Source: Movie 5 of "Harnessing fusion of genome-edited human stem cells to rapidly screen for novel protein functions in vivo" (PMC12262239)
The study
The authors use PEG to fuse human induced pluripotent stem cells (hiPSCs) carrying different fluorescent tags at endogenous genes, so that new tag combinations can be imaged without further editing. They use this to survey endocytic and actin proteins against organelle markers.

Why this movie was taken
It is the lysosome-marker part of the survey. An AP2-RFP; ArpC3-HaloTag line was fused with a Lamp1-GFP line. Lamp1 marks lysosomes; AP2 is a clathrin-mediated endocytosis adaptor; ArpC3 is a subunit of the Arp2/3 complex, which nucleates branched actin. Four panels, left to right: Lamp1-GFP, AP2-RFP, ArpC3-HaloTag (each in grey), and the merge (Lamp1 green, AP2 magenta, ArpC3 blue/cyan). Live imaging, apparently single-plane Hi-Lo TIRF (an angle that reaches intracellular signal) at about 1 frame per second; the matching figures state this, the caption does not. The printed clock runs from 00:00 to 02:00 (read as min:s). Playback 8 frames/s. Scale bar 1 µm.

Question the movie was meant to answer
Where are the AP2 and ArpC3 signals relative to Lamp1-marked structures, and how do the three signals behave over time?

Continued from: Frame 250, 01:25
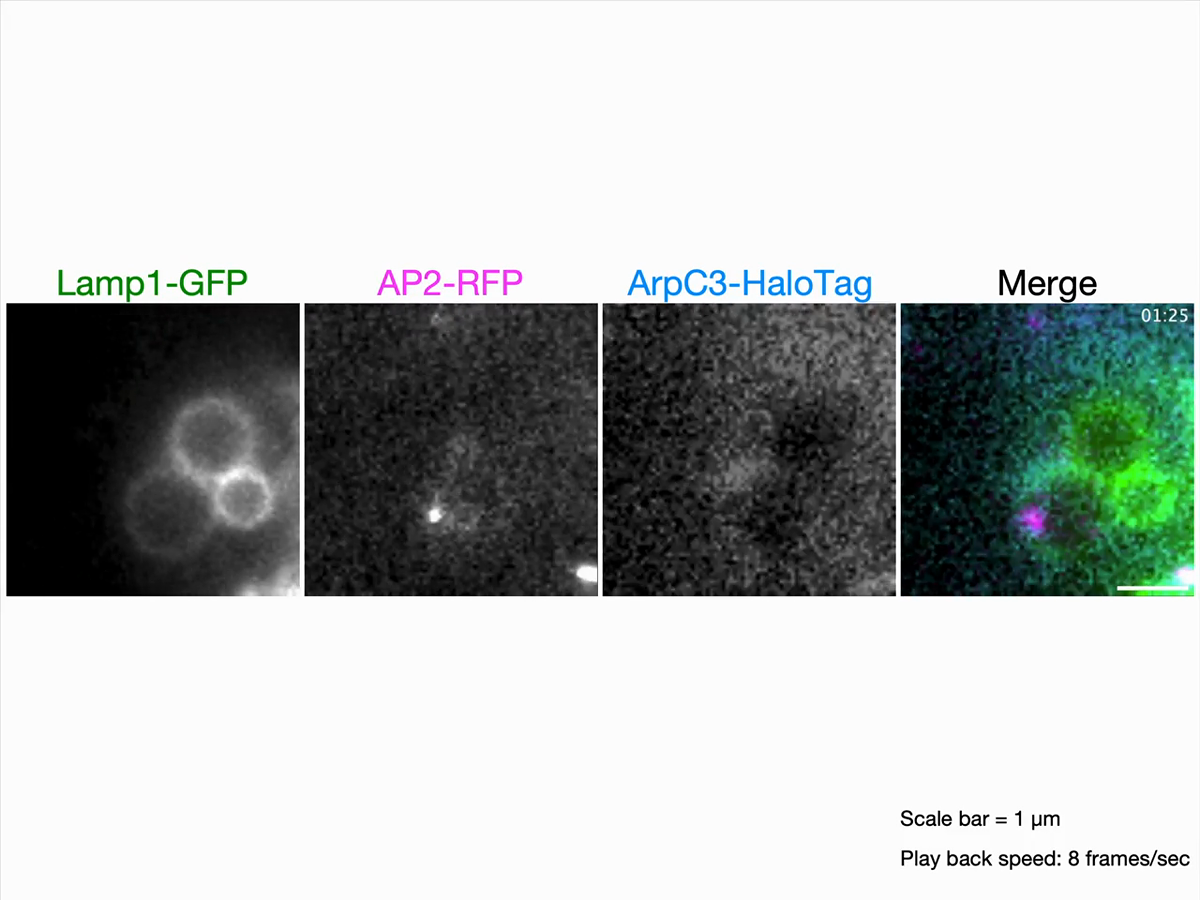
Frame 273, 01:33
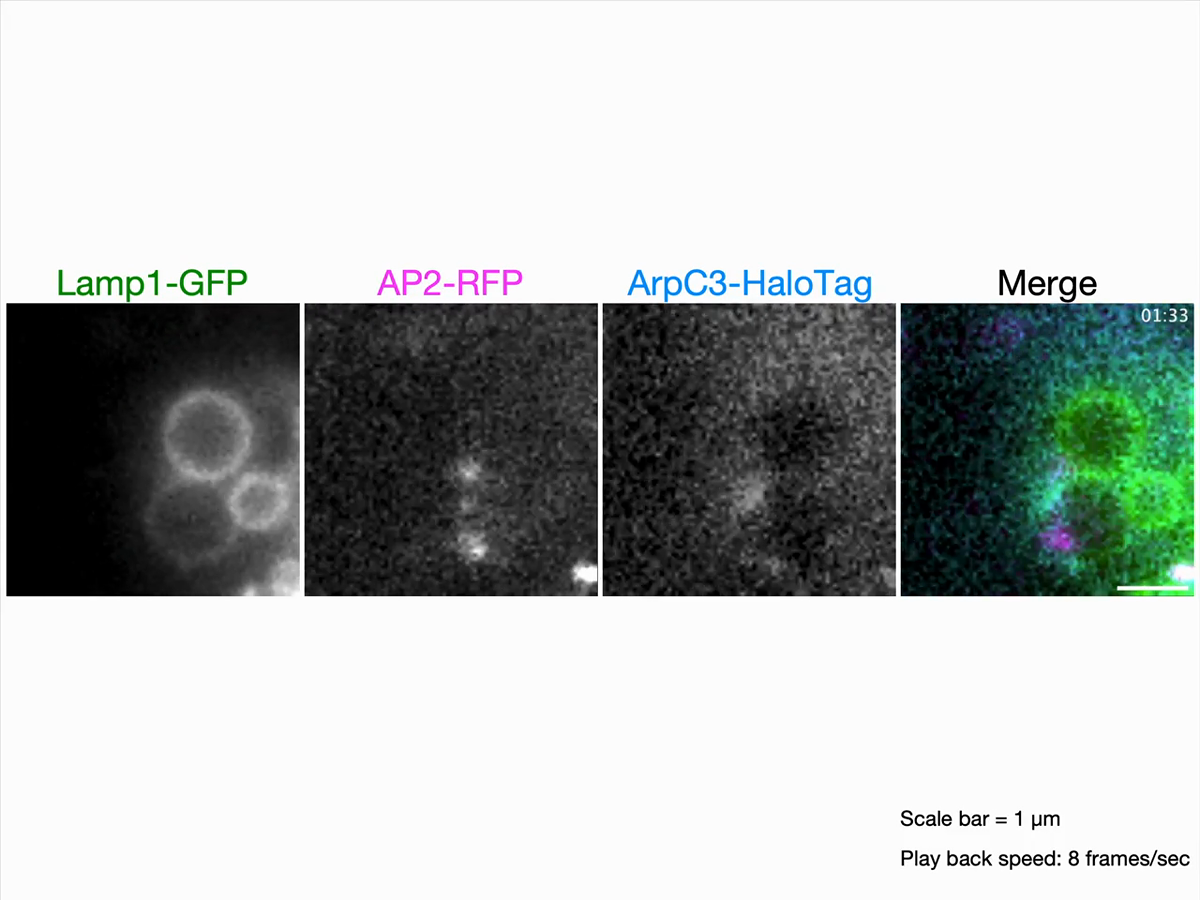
Branched actin builds again on the faint compartment's rim toward the bright lysosome, and AP2 returns there as a haze. The weak ArpC3 patch condenses by 01:27, elongates along the rim at 01:29, then softens without disappearing. The upper AP2 signal rises over the same seconds but is still diffuse at 01:33. The upper coat has therefore come back, by refocusing or reassembly, after my 01:25 reading that it was winding down. ArpC3 peaks before AP2 is compact and lies 0.3-0.4 µm away, unlike a single pit finishing with a late actin burst.

The lower AP2 punctum barely moves until 01:29, then shifts about 0.6 µm by 01:33. The faint compartment starts to move in the same seconds and covers about 0.4 µm in a similar direction, while the bright lysosome moves much less. The coat keeps about 0.45-0.5 µm from the compartment's centre throughout and swings about 30° around it. Its longer path is therefore what an attached coat would show if the compartment turned as it moved, or if the coat slid along its surface.

The small lysosome shifts about 0.25 µm and opens a small gap from the bright one by 01:33, so their contact is reversible.

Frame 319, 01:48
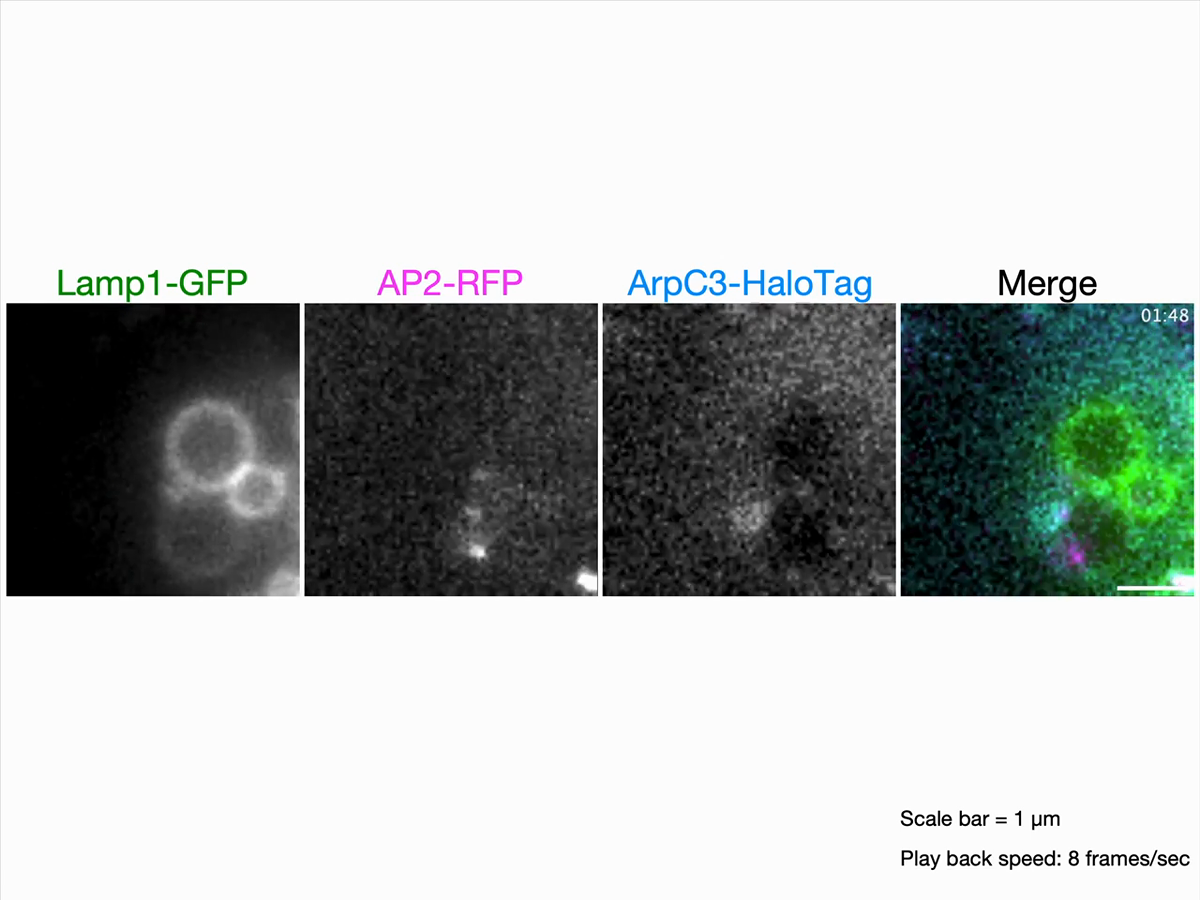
The AP2 coat near the bright lysosome fades while a separate spot between it and the lower coat takes over. The upper AP2 punctum is compact at 01:34-01:36, turns hazy by 01:38-01:40 and is near background by 01:44. The middle spot, already weak at 01:34, is the stronger one by 01:39 and flickers on to 01:48. The two clear AP2 coats are therefore about 0.6 µm apart at the end instead of 1.1 µm because a different spot is visible, not because one coat moved.

ArpC3 is an elongated patch at 01:35, weakens to a dim smear by about 01:40-01:46, and is compact again at 01:48. At the middle spot the weak ArpC3 lies within about 0.1-0.2 µm of AP2 at 01:39, 01:42-01:43 and 01:47-01:48, the closest pairing since the start. That fits a coat with its own small actin patch, as at an ordinary endocytic site, beside the broader actin zone.

The lower coat moves with the faint compartment until about 01:35 and then both stop, which again fits attachment.

The small lysosome, slightly apart from the bright one at first, is pressed against it again by about 01:42 without fusing. A small Lamp1 spot is visible at the junction at 01:48, perhaps a bud or neighbouring vesicle.

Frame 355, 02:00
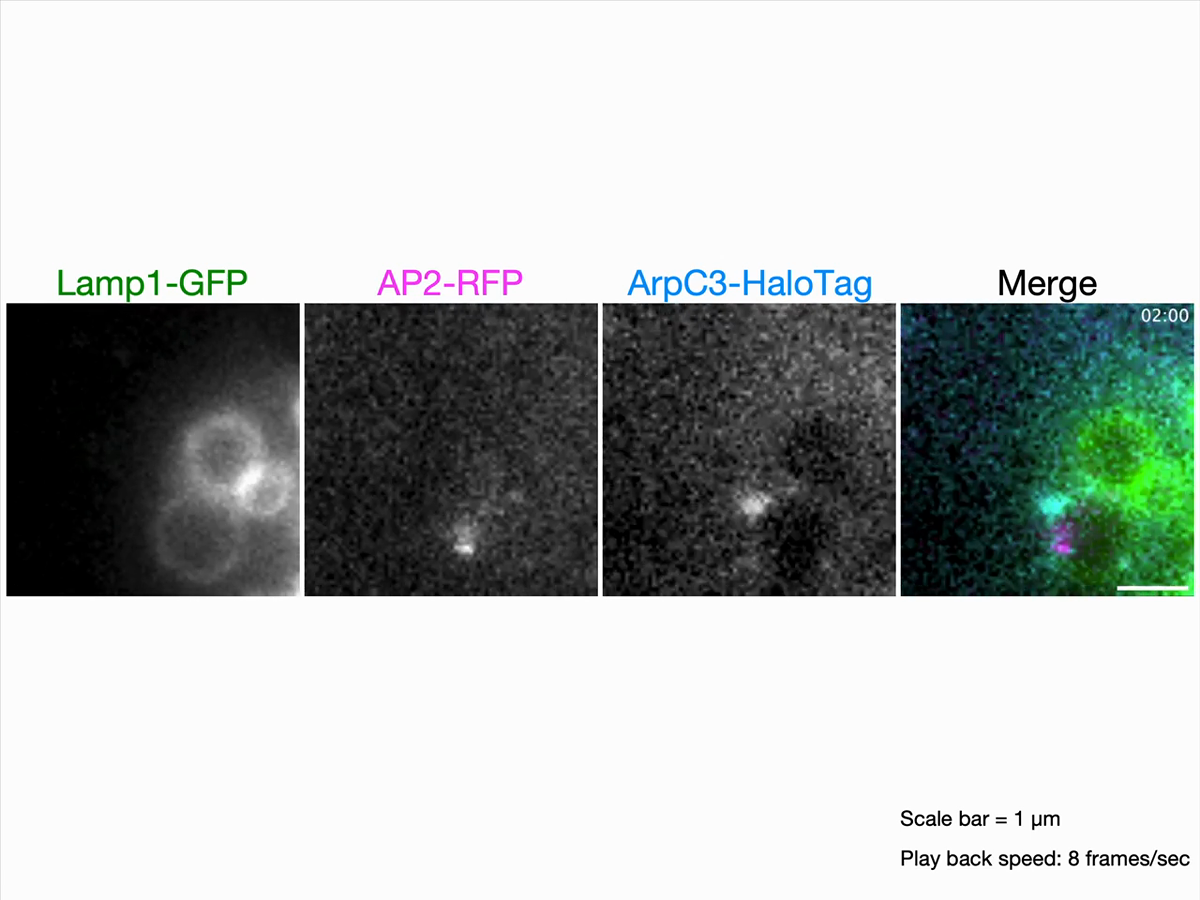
Branched actin builds up strongly on the faint compartment's rim while the upper AP2 coat reappears and then blurs. AP2 is compact beside the bright lysosome at 01:49, 01:52, 01:54 and 01:56-01:57, as the middle spot fades. ArpC3 elongates toward it by 01:52-01:56, then tightens into an intense focus with a thin arm toward the junction. The upper AP2 spreads into a haze from 01:58, but its total signal does not fall below its earlier level, and the bright lysosome blurs in the same seconds. A late Arp2/3 burst before coat departure is therefore possible but not shown; a depth change is enough to explain it.

The lower AP2 coat lasts to the end, about 0.6 µm from the ArpC3 focus. Over the movie, AP2 and ArpC3 stay close to these Lamp1 membranes but are mostly offset, with actin pulsing beside longer-lived coats. The lower coat moves with the faint compartment, which favours a coat on that organelle. A separate nucleator, perhaps WASH, remains a guess, and nearby plasma membrane is not fully excluded.

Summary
Lysosomes carry Lamp1 on their limiting membrane, AP2 assembles clathrin coats, and Arp2/3 builds branched actin. With all three tagged in one fused cell, AP2 and ArpC3 concentrate from 00:00 around a compartment with little Lamp1, while the Lamp1-rich lysosome touching it has few puncta beyond their junction. ArpC3 is the less stable partner: patches form and fade over seconds to more than ten seconds, as at 00:14-00:21, 00:36-00:42 and 00:53-01:10. A lower AP2 coat persists from about 00:30 to 02:00 and moves with the low-Lamp1 compartment. The coat near the junction turns hazy and sharp several times, often with unchanged total AP2 and as the Lamp1-rich lysosome changes sharpness, so most of these changes are probably depth rather than coat turnover; the fading around 01:18-01:24 is the best candidate for real loss. Actin also changes place, from mainly the outer rim before 00:51 to the rim toward the Lamp1-rich lysosome afterwards, ending as an intense focus at 02:00. A smaller lysosome moves in steps, touches the Lamp1-rich one from about 00:45 and shows no visible fusion. No vesicle is seen leaving.

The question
Partly answered. AP2 and ArpC3 lie close to Lamp1 membrane, mainly around one low-Lamp1 compartment (00:00, 00:29, 01:10, 02:00). Most ArpC3 patches lie 0.6-0.75 µm from its centre, just outside its rim, and usually 0.35-0.6 µm from the nearest AP2 punctum; a closer pairing, 0.1-0.2 µm, appears at the junction at 00:00 and at one spot around 01:39-01:48. Actin pulses beside longer-lived AP2 coats. From 00:30 to 02:00 the lower coat stays about 0.47 µm from the compartment's centre (SD 0.05 µm), and their 3 s steps agree (correlation about 0.8, against 0 for the Lamp1-rich lysosome). That is good evidence for a coat on, or held to, this organelle. It is one coat in one small region, and a single plane cannot fully exclude plasma membrane dragged along with it. The separate AP2 panel runs about 2 s ahead of the clock, so its order against ArpC3 should be read from the merge.

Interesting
First, AP2 and ArpC3 favour the low-Lamp1 compartment over its Lamp1-rich neighbours. It may be an immature endolysosome or macropinosome. In the study's companion Rab5 movie, AP2 and ArpC3 puncta likewise sit mostly apart from each other around a Rab5-marked ring of about 1 µm, so an early-endosomal or macropinosome identity is plausible. The bias is clear here; the identity is a guess. Test with Rab5 and Lamp1 in the same cell, dextran pulse-chase, a pH probe, and 3D imaging with a membrane dye.

Second, actin recurs on the same rim mostly beside AP2 rather than on it, without clear coat loss, and farther away than the roughly 0.15 µm reported at plasma-membrane pits in similarly tagged hiPSCs [PMC9217951]. A separate nucleator could maintain it: WASH on endosomes [PMC3380866], or WHAMM, which builds branched actin near clathrin buds on autolysosomes [PMC6697732]. I am moderately sure of the offset and unsure of the cause. Test by tagging WASH, WHAMM and N-WASP, removing each, and adding CK-666, using simultaneous channels.

Third, the small and Lamp1-rich lysosomes stay together for most of the last 75 s, separating slightly around 01:33-01:40, with strong Lamp1 signal at their contact by 02:00. This could be tethering before fusion or kiss-and-run exchange, although overlapping membranes would also look brighter. The contact is clear; its meaning is not. Test with longer imaging, lumenal dye exchange and HOPS depletion.

